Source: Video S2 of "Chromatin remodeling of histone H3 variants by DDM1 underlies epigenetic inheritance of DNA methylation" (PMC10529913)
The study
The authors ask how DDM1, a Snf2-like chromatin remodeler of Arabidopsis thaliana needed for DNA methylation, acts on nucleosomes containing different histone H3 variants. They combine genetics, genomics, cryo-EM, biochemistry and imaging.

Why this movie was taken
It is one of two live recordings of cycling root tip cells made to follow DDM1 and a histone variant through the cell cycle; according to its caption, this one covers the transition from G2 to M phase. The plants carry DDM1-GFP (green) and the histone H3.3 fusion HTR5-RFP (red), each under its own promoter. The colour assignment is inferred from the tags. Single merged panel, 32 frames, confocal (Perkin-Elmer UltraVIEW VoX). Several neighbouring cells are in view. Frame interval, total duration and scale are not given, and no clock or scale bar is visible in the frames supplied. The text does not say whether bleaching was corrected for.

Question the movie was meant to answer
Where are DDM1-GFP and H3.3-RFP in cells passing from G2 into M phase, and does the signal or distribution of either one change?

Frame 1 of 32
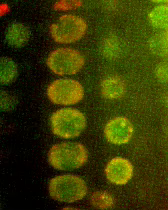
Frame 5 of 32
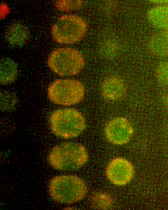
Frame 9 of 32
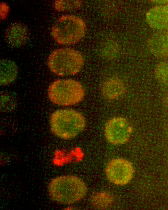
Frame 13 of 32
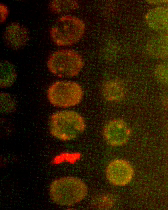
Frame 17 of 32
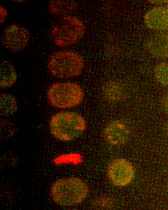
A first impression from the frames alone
DDM1 drops while the nuclear territory is still recognisable, before H3.3 chromatin compacts. In frame 6 this nucleus still holds DDM1 throughout. In frame 7 its DDM1 is already much weaker, yet H3.3 still occupies nearly the full interphase width and is only patchy. The bright, compacted H3.3 mass without a rounded outline appears in frame 8. DDM1 loss may therefore begin before full condensation, and possibly before complete envelope breakdown. That would suggest active release, for example by mitotic phosphorylation, export or turnover, rather than passive spilling alone. The order rests on one frame in one cell with no envelope marker, and early envelope rupture could look the same.

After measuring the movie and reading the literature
DDM1 partly leaves just before chromosomes fully condense
In the one root cell seen entering mitosis, the chromatin remodeler DDM1 loses part of its nuclear signal one frame before it disappears, evenly across the nucleus and while chromatin is already condensing, which fits ordinary leakage through an opening nuclear envelope but was not tested against it.

The tests that would settle the mechanism, an envelope marker, an inert nuclear protein and more cells, cannot be run on these movies. Everything here comes from one cell entering mitosis (1 of 1); the other movie offers none.

What is seen: DDM1 fills this nucleus through frame 6 and is gone from its territory by frame 8. Frame 7 is intermediate. Relative to neighbours, background-subtracted DDM1-GFP goes from 0.98 to 0.64 to 0.08. No step as large occurs among 105 in seven other nuclei. Bleaching, saturation and blending do not explain it.

The size is uncertain. H3.3-RFP also dips in frame 7 and then recovers, which suggests a small focus shift. Across other nuclei, such a red dip predicts a green step of -0.141; -0.324 was observed, about four residual SDs lower. Some DDM1 has therefore left, perhaps nearer a fifth than a third.

The proposed order does not hold. H3.3 chromatin was already clumped, and its occupied area falls in frame 7 itself, 488 to 394 pixels, towards 293 in frame 9. Only the final bright collapse comes later. Loss and condensation overlap.

Why it leaves is untested. Chromatin-rich and chromatin-poor areas keep the same fraction, 0.636 and 0.642, so there is no sign of selective stripping from chromatin. An even drop fits leakage, but also export, a focus shift, or one abrupt rupture averaged within an exposure. Green beside this cell clearly rises into frame 8 (0 of 75 control steps as large, on either side), so at least some DDM1 spreads into the cytoplasm. The rise into frame 7 is only suggestive (1 of 75 on the right, 9 of 75 on the left). I first read the red dip as diffuse histone leaking too; red flanks do not rise, so I withdraw that.

I favour a permeability barrier that fails gradually at the end of prophase, at about 65%. That sequence is known: in chicken cells an NLS reporter leaks before lamina breakdown and most chromatin proteins drop sharply at breakdown, and in plants breakdown is placed in late prophase. Specific early release is kept at about 8-10%.

The paper says that DDM1 dissociates upon mitosis and is evicted. Its stills show interphase or S phase (Figure 6; Figure S1), and its graphical abstract and model do not show the timing. What is left as new is a single intermediate frame in one cell. It is ordinary unless an inert marker shows DDM1 leaving first.

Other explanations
Shares overlap where causes can combine.
1. Focus or z shift. As contributor about 60%; alone about 5%. For: red dips and recovers; even loss. Against: green falls about 4 SD beyond what the red dip predicts, then vanishes.
2. Active DDM1-specific export or phosphorylation-driven release before the barrier opens. About 10%. For: sharp, full-width green outline in frame 7; no red leak seen; export would also be even. Against: no positive evidence; release from chromatin alone inside a closed nucleus would not lower the total.
3. One abrupt rupture averaged within the frame 7 exposure. About 15%. For: interval and exposure unknown; even loss. Against: nothing measured here excludes it.
4. Turnover as main cause. About 5%. Against: flank green rises at frame 8 (0 of 75 controls). S1 metaphase haze was visible but box means did not separate it from interphase cytoplasm, so S1 does not help.
5. Bleaching, saturation, blending: do not explain the green step.

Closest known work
Nearest: PMC8823707 (opened in passages), chicken DT40: barrier loss with 3xGFP-NLS leakage before lamina breakdown; most interphase chromatin proteins stay until breakdown, then drop sharply. Same: partial loss then sharp loss. Differs: vertebrate, many cells, inert marker; no DDM1.
PMC10529913 (source, opened in passages): same cell, mitotic loss stated; no frame-level timing.
PMC10355831 (opened in passages): C. elegans, stepwise pore disassembly and permeabilization.
PMC6527396 (opened in passages): review, plant envelope breakdown in late prophase.
PMC4700127 (opened in passages): Arabidopsis root EB1c-GFP leaves nuclei at prophase; authors say this may be independent of envelope breakdown.
PMC10369972 (preprint of the source; seen in search, not opened).
Left as new: only the one-frame partial DDM1-GFP step, in 1 cell.

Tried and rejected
Blending, bleaching and saturation. Focus shift as the whole cause: green exceeds the prediction from red, but a partial role stays. Selective loss from chromatin: not seen. Diffuse RFP as an inert leak marker, which I first took as support: withdrawn, because red flanks do not rise and total red recovers. The scaled-copy fit (slope 0.62, r 0.954) is kept only as a description, since a focus shift would also give it. Repeat in S1: none in view. S1 cytoplasmic DDM1: inconclusive. Searches on DDM1/LSH at mitotic entry: nothing closer.

